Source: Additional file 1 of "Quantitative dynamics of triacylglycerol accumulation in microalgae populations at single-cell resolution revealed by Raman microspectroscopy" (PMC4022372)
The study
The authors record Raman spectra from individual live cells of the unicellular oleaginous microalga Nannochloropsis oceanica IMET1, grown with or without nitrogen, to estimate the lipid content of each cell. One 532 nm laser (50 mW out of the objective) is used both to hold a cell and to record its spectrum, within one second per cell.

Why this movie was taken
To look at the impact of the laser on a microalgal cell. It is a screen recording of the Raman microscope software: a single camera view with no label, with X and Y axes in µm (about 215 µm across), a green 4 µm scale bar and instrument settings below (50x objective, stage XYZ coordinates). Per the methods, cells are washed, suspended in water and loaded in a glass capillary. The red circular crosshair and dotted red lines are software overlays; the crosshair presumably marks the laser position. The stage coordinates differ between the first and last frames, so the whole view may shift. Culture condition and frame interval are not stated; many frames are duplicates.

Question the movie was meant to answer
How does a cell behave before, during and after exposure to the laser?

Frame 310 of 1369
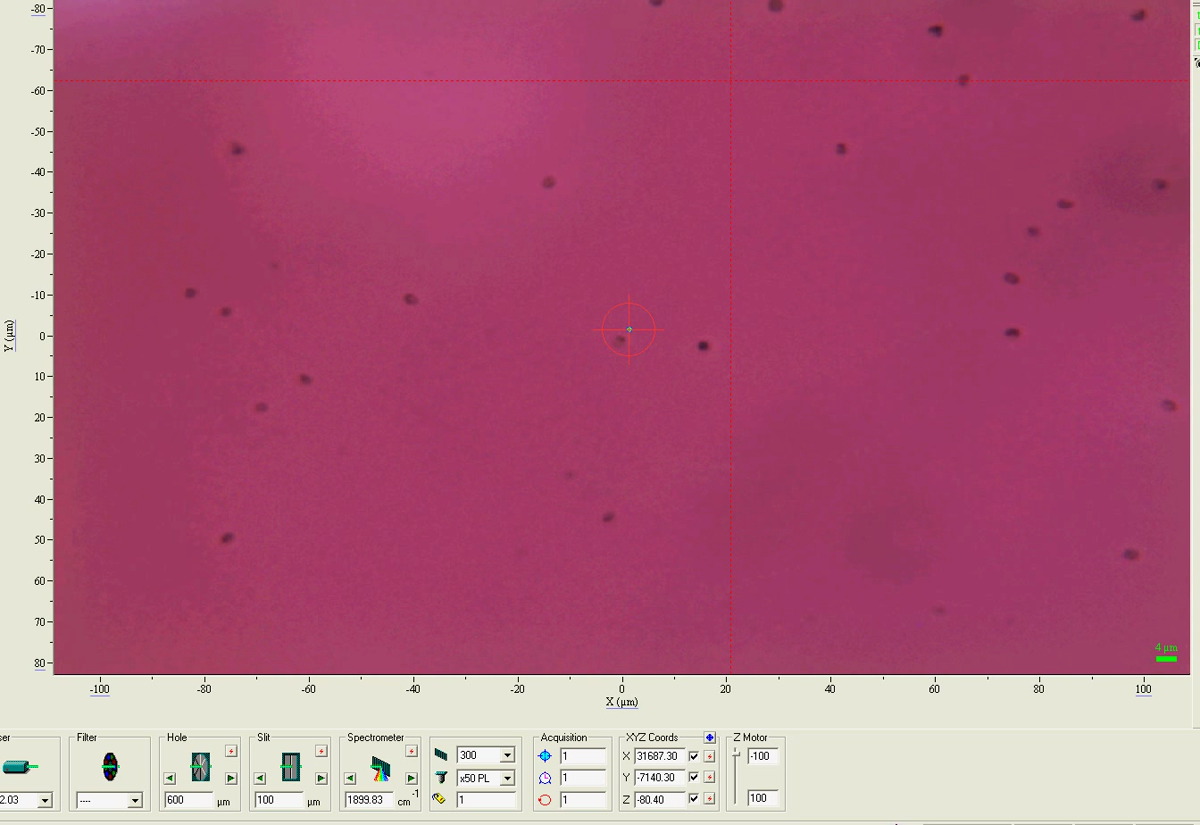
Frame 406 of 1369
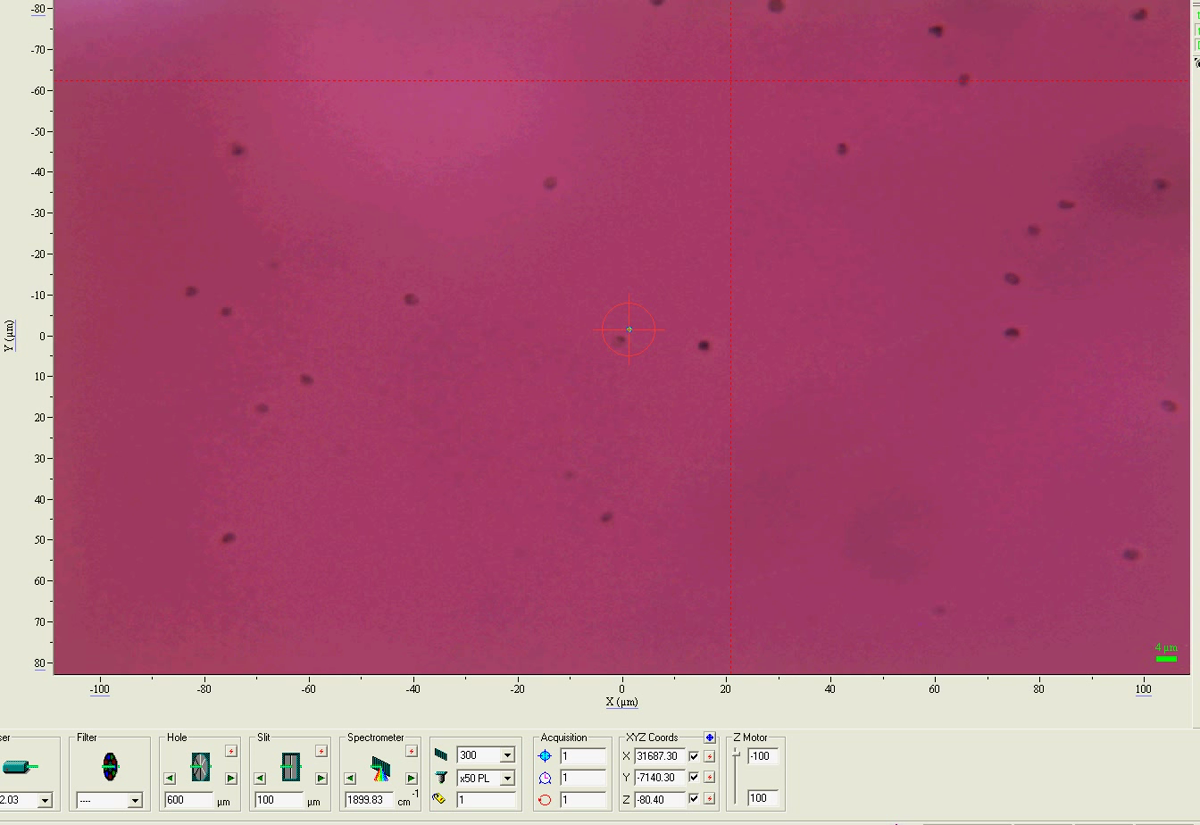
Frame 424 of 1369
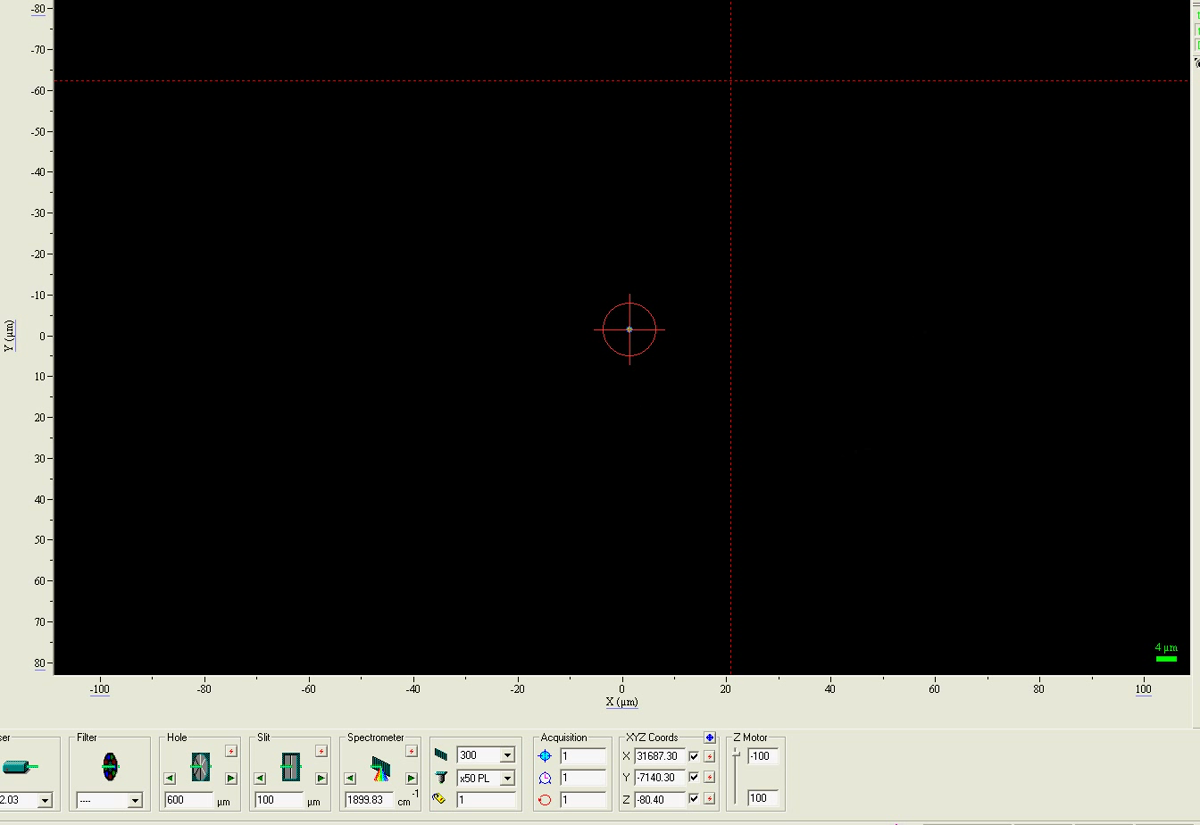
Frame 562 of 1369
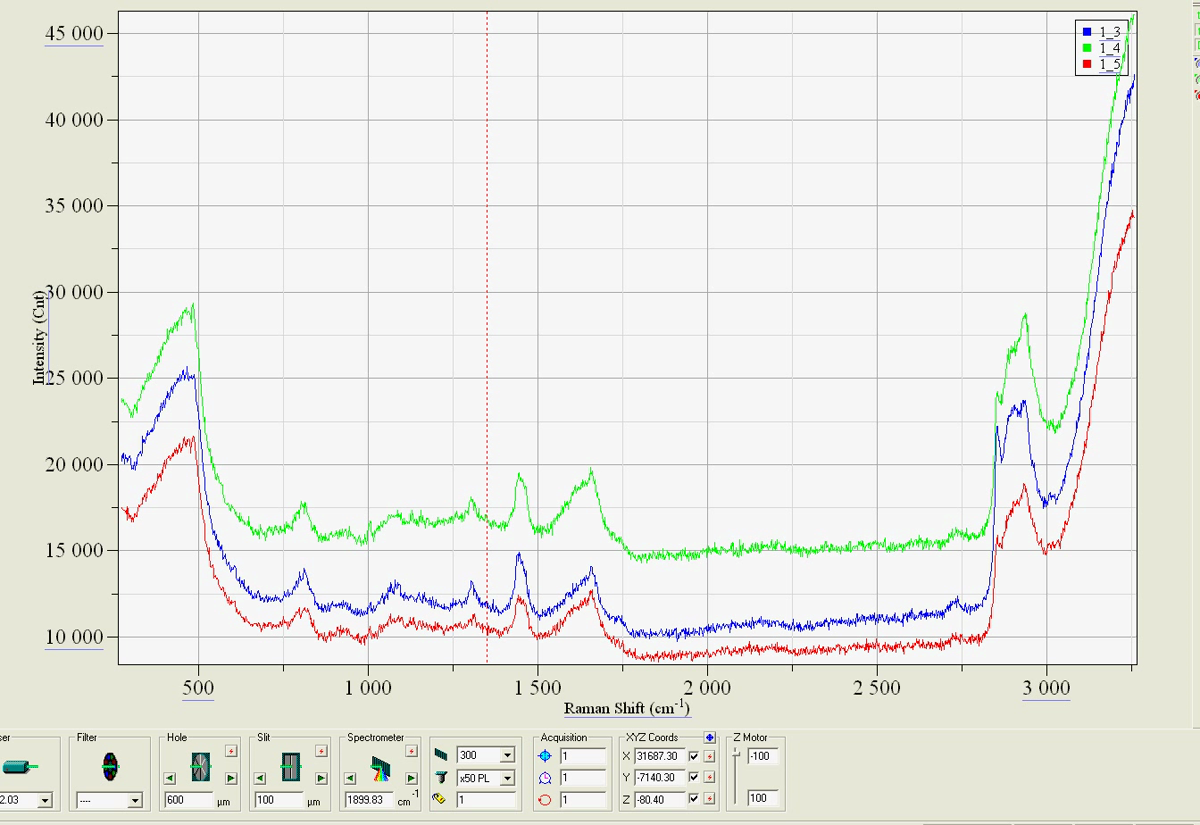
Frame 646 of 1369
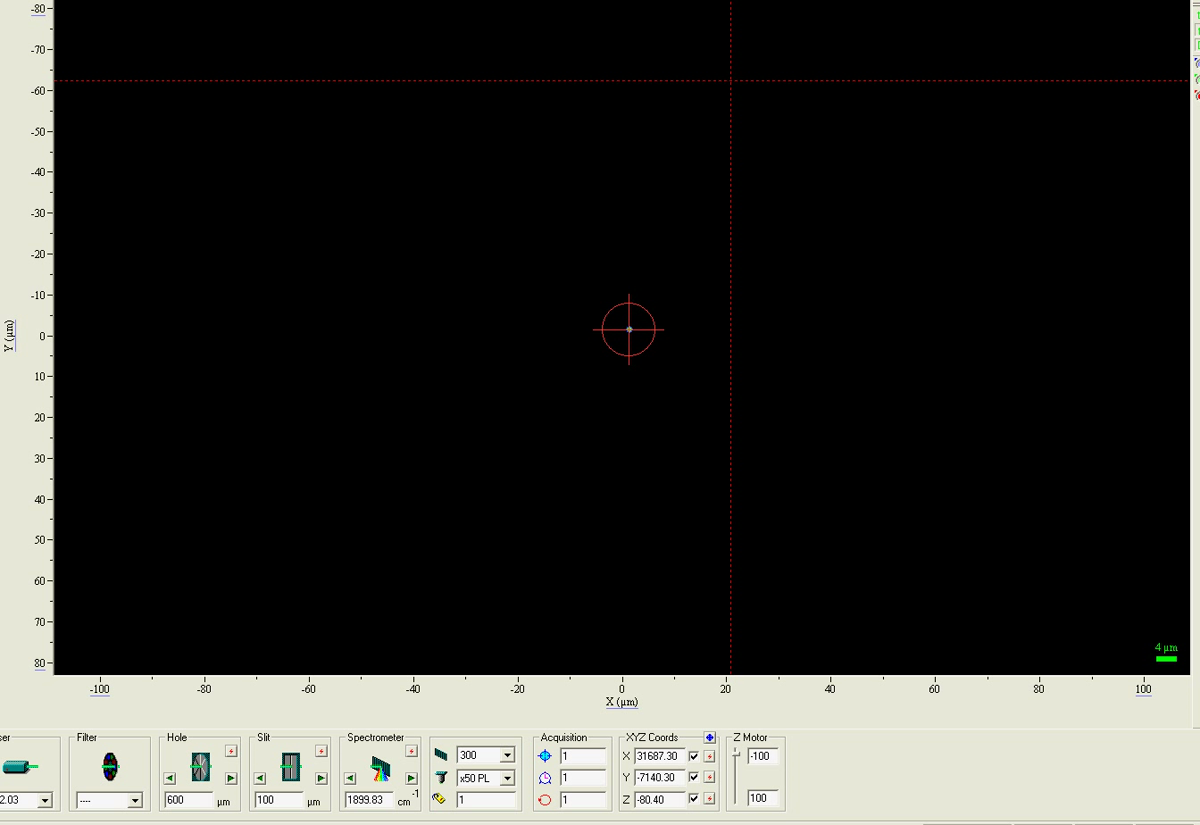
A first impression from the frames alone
One cell loses both drift and jitter at the focus while its neighbours keep moving. Seen: once settled, the cell steps about 0.03 µm between camera updates, like fixed dirt, while most others step 0.1–0.2 µm. Across the dark period it ends within about 0.3 µm of its earlier place, while the other matched cells advance 1–7 µm. Inference: the beam traps it or presses it against the wall. The neighbours act as an internal control against flow having stopped. A single cell and unlogged beam timing leave chance wall contact possible.

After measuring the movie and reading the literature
Laser spot pins one drifting algal cell
One algal cell stays almost still while centred on the measuring laser's spot, as its neighbours keep drifting, and it drifts again once the stage is moved: this is the optical trapping that the paper says it used.

First, what cannot be tested: this is one exposed cell in one movie, the laser is not logged, and release coincides with a stage move. The cause is therefore inferred.

The stillness is seen. Across the dark Raman acquisition the held cell moved 0.24 µm, whereas 18 of 18 matched neighbours moved 1.3-7.1 µm, all in one direction. After release, none of 252 overlapping displacements of similar duration, from at most 18 cells, was under 0.67 µm. Jitter agrees, less decisively. The cell's position spread was 0.040 µm before and 0.047 µm after the dark period, like fixed dirt, and none of 184 windows from cells outside the beam was as low. But before the dark period 1 of 19 neighbours was equally confined over the same six updates, after it 1 of 18 stepped as little, and 1 of the 184 windows did too. The windows are not independent.

The display does not cause it. Other cells given the same overlay mask keep moving, and the held cell's pixels refresh at each update.

Trapping is the best explanation. A red-weighted spot appears during the stage move at (619.8, 339.8) px, and the cell is then held within about 0.2 µm of it, about 2.5 µm from the crosshair. I infer that the spot marks the beam; whether it is emission or leaked light is not known. When the stage moves, the cell travels with the field and drifts 1.4 µm within 54 frames. Adhesion would not be expected to end that way, but is not excluded: the cell was a slow drifter before exposure, though it jittered normally.

Two further tests were run. Six neighbours at 15-61 µm show no consistent motion toward the beam, so long-range convection finds no support; a short-range flow is untested. The cell's image flips during the dark period, which I first took as rotation in a trap. A cell outside the beam also turned about 160 degrees, so this no longer counts as evidence. Whether the cell floats in the trap or is pressed on a wall is open.

Nannochloropsis does not swim, so what is lost is Brownian motion and drift, not vital activity.

The source paper states that this cell was optically trapped by the 532 nm laser. All five figures and the available supplement show spectra, TAG and unsaturation, not positions. Trapping of another microalga is described elsewhere. The finding is real and reasonably interpreted, but it is the paper's stated method; only the numbers are added.

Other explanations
1. Adhesion to the glass, by chance or laser-induced, freed by the stage move (about 8%). For: stillness equals dirt, it persists at frames 784-841 with unknown beam state, and the cell drifted slowly before exposure. Against: it jittered normally before, stops within about 0.2 µm of the spot, and drifts within a few updates after the stage moves. A cell glued to the glass would not be expected to come loose from a stage move, since glass and water travel together (inference).
2. Thermal or convective capture (about 3%). Test run: of 6 neighbours at 15-61 µm, motion toward the beam relative to median drift in frames 238-421 is 0.00, 0.63, -0.04, -0.22, 0.40, -0.06 µm. No consistent inflow and none in the nearest cell; only one neighbour within 30 µm, so a short-range flow is not excluded.
3. Overlay, low contrast or codec freezing (about 1%). Against: masked controls move, pixels refresh.
4. Flow stopped (under 1%). Against: 18 of 18 neighbours advance.
Loss of swimming does not apply: Nannochloropsis is non-motile (established knowledge), so what is lost is Brownian motion and drift.

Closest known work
Nearest, opened: PMC4022372 (source). Same cell; states that it was optically trapped. Only the measured confinement, neighbour control and release are added here; no new phenomenon.
PMC6722566 (opened, passages): tweezers phototoxicity review citing Pilát et al. 2013 on optical trapping of the microalga Trachydiscus minutus at 735-1064 nm; same kind of effect, other alga, wavelength and aim (damage).
PMC3231231 (opened, passages): Raman of single algal cells held in agarose; immobilisation is mechanical.
PMC5881070 (opened, passages): 532 nm irradiation and bacterial growth; cells held in shallow chambers.
PMC2861675 (search result only, not opened): Raman tweezers holding live blood cells.

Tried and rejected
Frames 352-421: no further update seen, so they add no data. Frames 772-781: excluded, because fixed dirt and picture still shift about 2 µm as the light path settles. Frames before 286: excluded from the stillness measure because the cell's appearance is changing. Overlay and codec freezing: rejected. Crosshair as beam position: rejected. Pull toward the spot on arrival: the cell's shift of (-49.5, +44.4) px against a field median of (-47.6, +49.4), scatter about 2 px, is not claimed. Rotation in the trap as proof against adhesion: dropped after a cell outside the beam also turned. Inward motion of neighbours: no consistent inflow. Fastest drift after release as a laser effect: not claimed; it is the fastest of 18 cells over the whole segment, but over frames 892-1000 another cell is faster (2.46 versus 1.57 µm per 100 frames).

